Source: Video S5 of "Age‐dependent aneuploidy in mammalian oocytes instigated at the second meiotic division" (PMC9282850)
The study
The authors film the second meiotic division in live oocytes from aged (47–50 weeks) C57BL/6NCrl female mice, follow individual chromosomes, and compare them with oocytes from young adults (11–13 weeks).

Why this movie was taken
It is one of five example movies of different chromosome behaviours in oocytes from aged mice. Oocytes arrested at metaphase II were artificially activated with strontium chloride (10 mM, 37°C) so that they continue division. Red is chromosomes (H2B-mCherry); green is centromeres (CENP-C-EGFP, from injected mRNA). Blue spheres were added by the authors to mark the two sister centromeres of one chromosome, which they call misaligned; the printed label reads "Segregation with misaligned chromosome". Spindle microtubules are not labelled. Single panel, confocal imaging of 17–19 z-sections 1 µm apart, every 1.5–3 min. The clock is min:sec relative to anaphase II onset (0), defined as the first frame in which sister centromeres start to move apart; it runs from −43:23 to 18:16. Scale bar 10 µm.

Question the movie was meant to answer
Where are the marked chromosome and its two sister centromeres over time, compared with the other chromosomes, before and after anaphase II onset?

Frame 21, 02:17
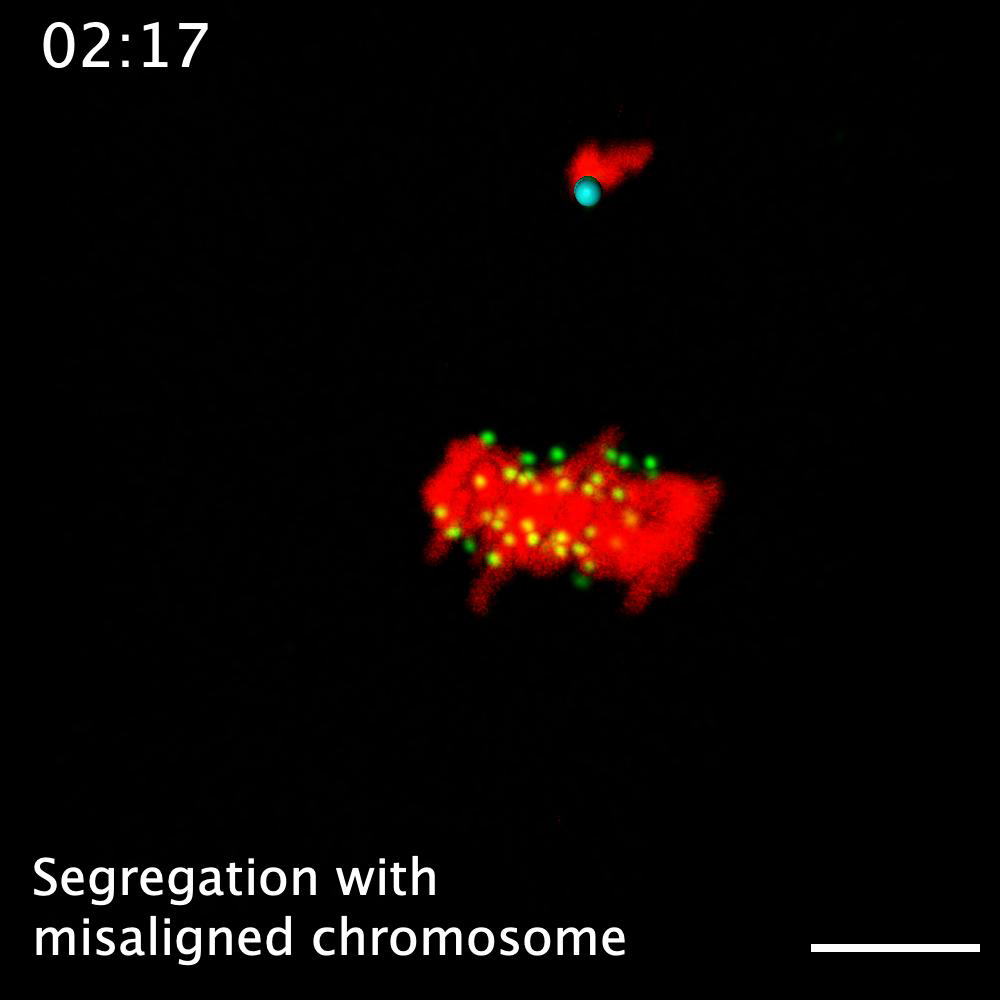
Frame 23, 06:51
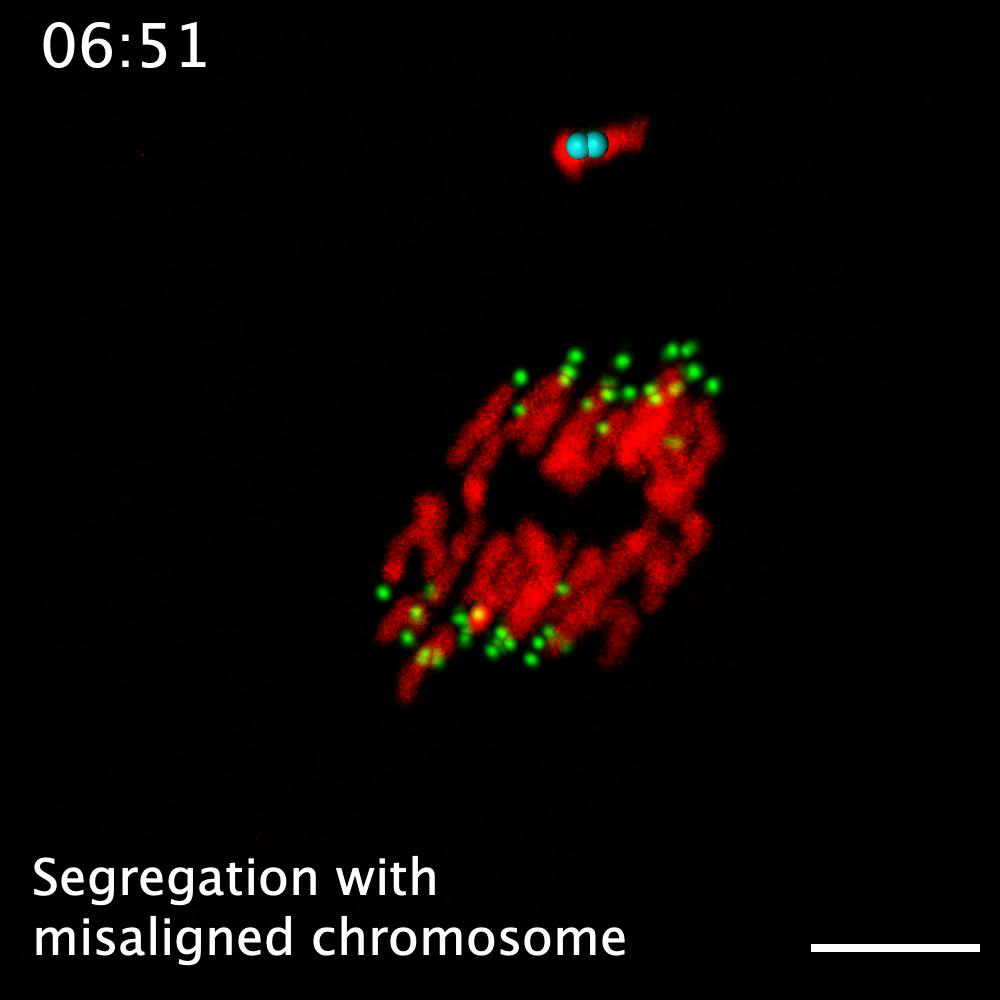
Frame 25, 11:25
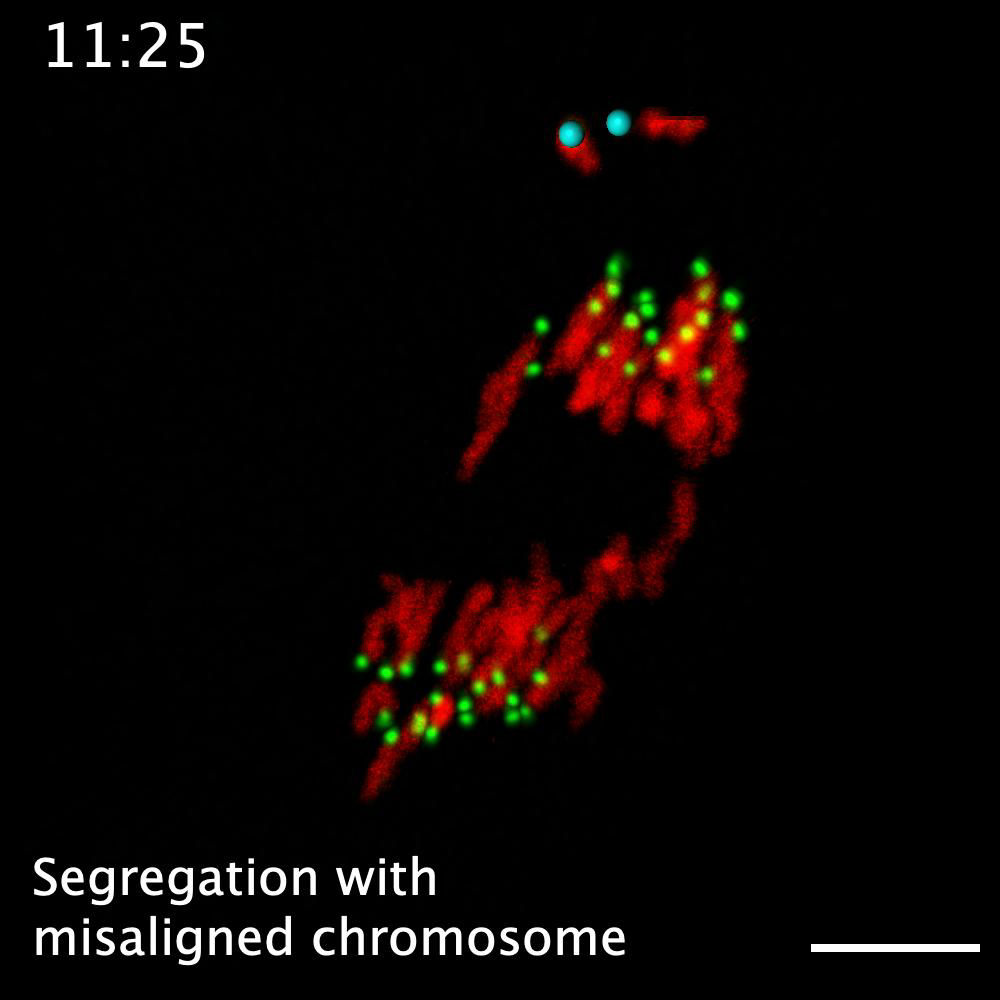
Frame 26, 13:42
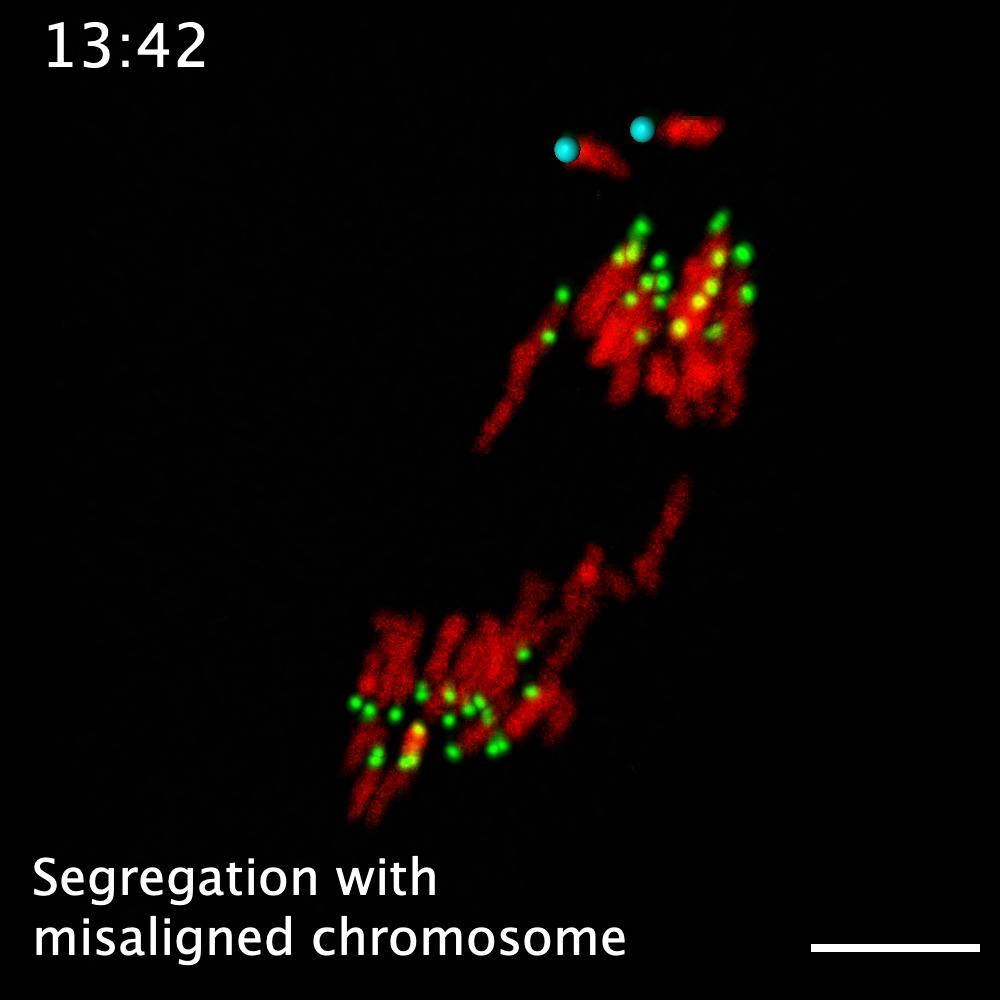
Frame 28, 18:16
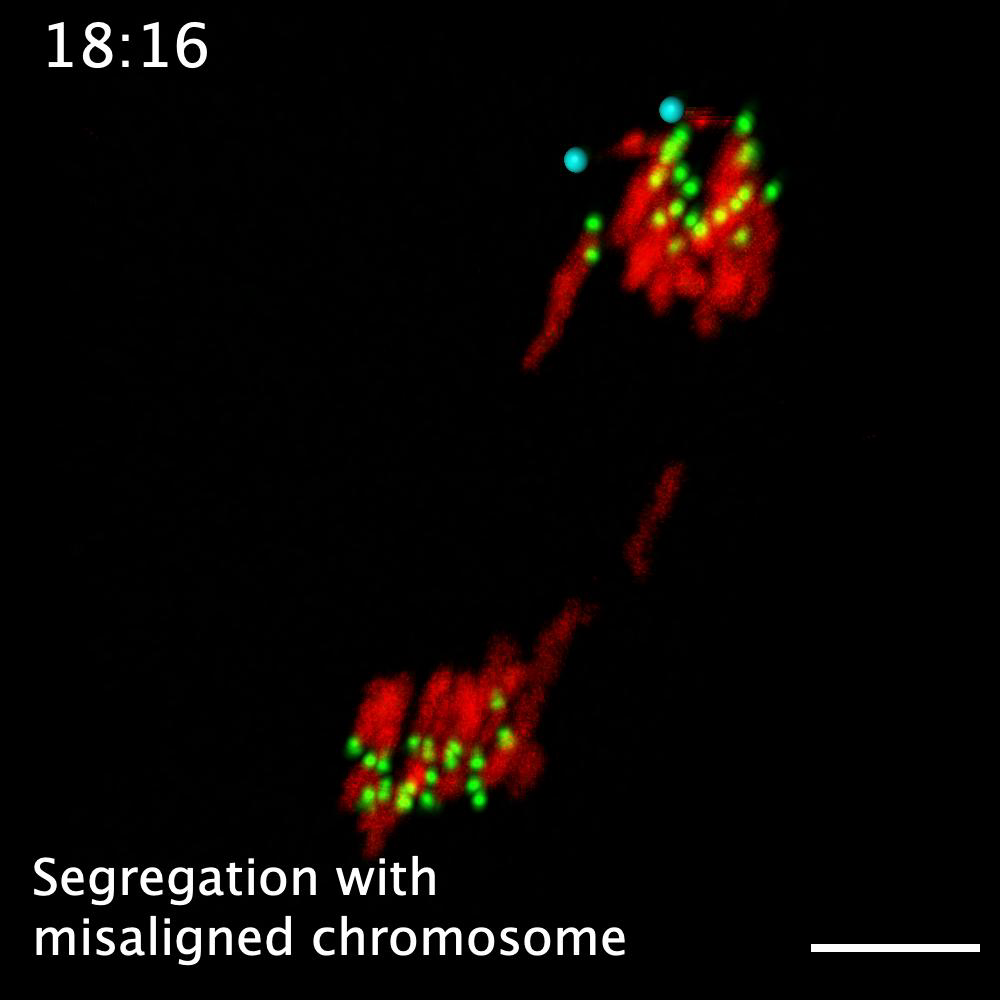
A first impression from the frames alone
The misaligned sisters come apart minutes after the plate sisters, as the nearer half of the spindle advances toward them. Seen: plate sisters start parting at 0:00, but the marked centromeres overlap at 2:17 and are only about 1 µm apart at 6:51. They then go to about 2, 3, 4.6, 6 and 6.4 µm. Known from other mouse eggs (cited in the notes): an active APC/C can separate sister centromeres without spindle tension. Inference: cohesin may be cut on time, with the sisters staying together until something disturbs them. The split coincides with the advance of the nearer set, so an arriving spindle pole, its astral microtubules or displaced cytoplasm could push the loose sisters apart. Late local separase action is the other option. The movie cannot tell these apart.

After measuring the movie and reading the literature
Stranded chromosome's two copies separate minutes late
In one egg from an aged mouse, the two copies of a chromosome stranded near a spindle pole came clearly apart about seven to nine minutes after the others; a pair left mid-spindle in a second egg parted later still while both chromosome groups had moved away from it, so an approaching group is not needed, but the cause was not tested.

Untested first: no microtubules, cohesin or catenation are visible, and only one movie has an off-plate chromosome, so the cause cannot be decided. One movie also runs against my preferred reading: in Video S4 the marked sisters go to one pole, yet open at onset (47 px against a baseline maximum of 24).

Seen: the delay is real. Plate centromeres have begun to part at 0:00 and form two sets by 4:34, but the marked sisters stay within their own earlier scatter (mean 12, maximum 28 px) through 6:51 and first exceed it at 9:08 (31 px), reaching 106 px at 18:16 before closing inside the nearer set. The normal pair in S1 is at 151 px by 5:12. The authors' 3D tracks in Fig. S3C show the same late rise in 2 of 2 misaligned chromosomes, without comment, so hidden depth does not explain it. They are not the only slow ones: one orange trace ends lower. Distances in microns are unreliable, because the printed bar conflicts with Table S1; timing is not affected.

The reader's coincidence also holds: the gap to the nearer set closes from 239 to 49 px while the sisters spread. Before that, the pair is carried outward, still together, from 312 to about 380 px from the spindle midpoint, and this stops as they spread. After 9:08 one sister shifts sideways with the set (+64 versus +62 px), the other hardly at all. This favours some role for the half-spindle.

But approach is not required. In S3, a mid-spindle pair opens only between 16:00 (32 px, marginal) and 18:40 (75 px), while the nearest centromeres of both sets recede from it (140 to 182 and 244 to 373 px). That is one egg, and its forces may differ. Spindle sizes in Fig. S4A agree with the legend that the S5 chromosome sat near the pole all along.

Best explanation, about 60%: weak opposed pull left sisters together after a cell-wide trigger. Short inter-centromere distance and PMC8013787 support it: mouse MII eggs without microtubules separate only about half their centromeres, even after Rec8 destruction. S4 lowers it: such chromosomes are not always late (2 of 4 aberrant movies are). A spindle-triggered split (20%) and late local cleavage (15%) remain possible.

Verdict: observation confirmed; the cohesin-cut-but-together inference is plausible but unseen; approach is unnecessary in one other egg and untested here. The delay is in the source supplement. New, if anything, is how the pair spreads, in one egg.

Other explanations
(a) Approaching half-spindle or its microtubules triggers the split: about 20%. For: gap closes 239 -> 49 px as sisters spread; the pair's outward motion (312 -> 381 px) stops at about 9-11 min, just when they spread; between 9:08 and 18:16 one sister moves +64 px in x, like the set (+62), the other -1.5. Against: in S3 the pair passes its baseline maximum (31 px) marginally at 16:00 (32) and clearly at 18:40 (75) while the nearest centromere of both sets recedes: 140 -> 169 -> 182 px and 244 -> 302 -> 373 px (13:20-18:40). That shows approach is unnecessary in one other egg, not that it had no effect here. Spindle length 15-22 um (Fig. S4A) puts a pole at roughly 8-11 um, and the chromosome at 10 or 13 um, so it was near the pole from the start. Poles are not labelled in S3 or S5.
(b) Late local separase or cohesin cleavage: about 15%; cannot be tested here, not excluded. PMC8013787 weighs against it mildly.
(c) Depth or marker error: under 5% (Fig. S3C).
(d) Fixed-time release: disfavoured (about 9 min in S5, 16-19 min in S3; n = 2).

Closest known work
PMC9282850 (source, opened): delay plotted in S3C, undiscussed. 
PMC8013787 (nearest other paper, opened): tension-poor mouse MII sister centromeres separate inefficiently after APC/C activation; spindle force helps resolve catenanes. Differs: fixed spreads, drug-treated, no off-plate chromosome beside a working spindle. 
PMC6680117 (opened in part): same group, young eggs; laggard-producing chromosomes have short inter-centromere distance; no separation delay in the passages read. 
PMC10003635, PMC3240746, PMC2938479: search summaries only. 
Left as new: only the movie-level detail that the loose pair spreads as the half-spindle closes on it, in one egg.

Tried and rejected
Hidden depth separation: not supported by Fig. S3C. Approach of a set as a necessary trigger: against, S3, measured in a check (n = 1). Fixed delay: against, n = 2. 'Every chromosome without opposed pull is delayed': dropped, because S4 opens at onset. Arm splitting as proof of early cohesin loss: dropped; MII arms are already free (established knowledge) and rotation mimics it. Set clustering before 4:34, and in S3 after 26:40, is unreliable and not used. Sphere separations in S1-S4 are 2D only. A check printed nothing; a check replaced it. Not run, not possible here: microtubule, cohesin or securin imaging, blocked elongation, more off-plate eggs. Side remark: a chromatin rod without visible centromere stays at the midzone, not pursued.

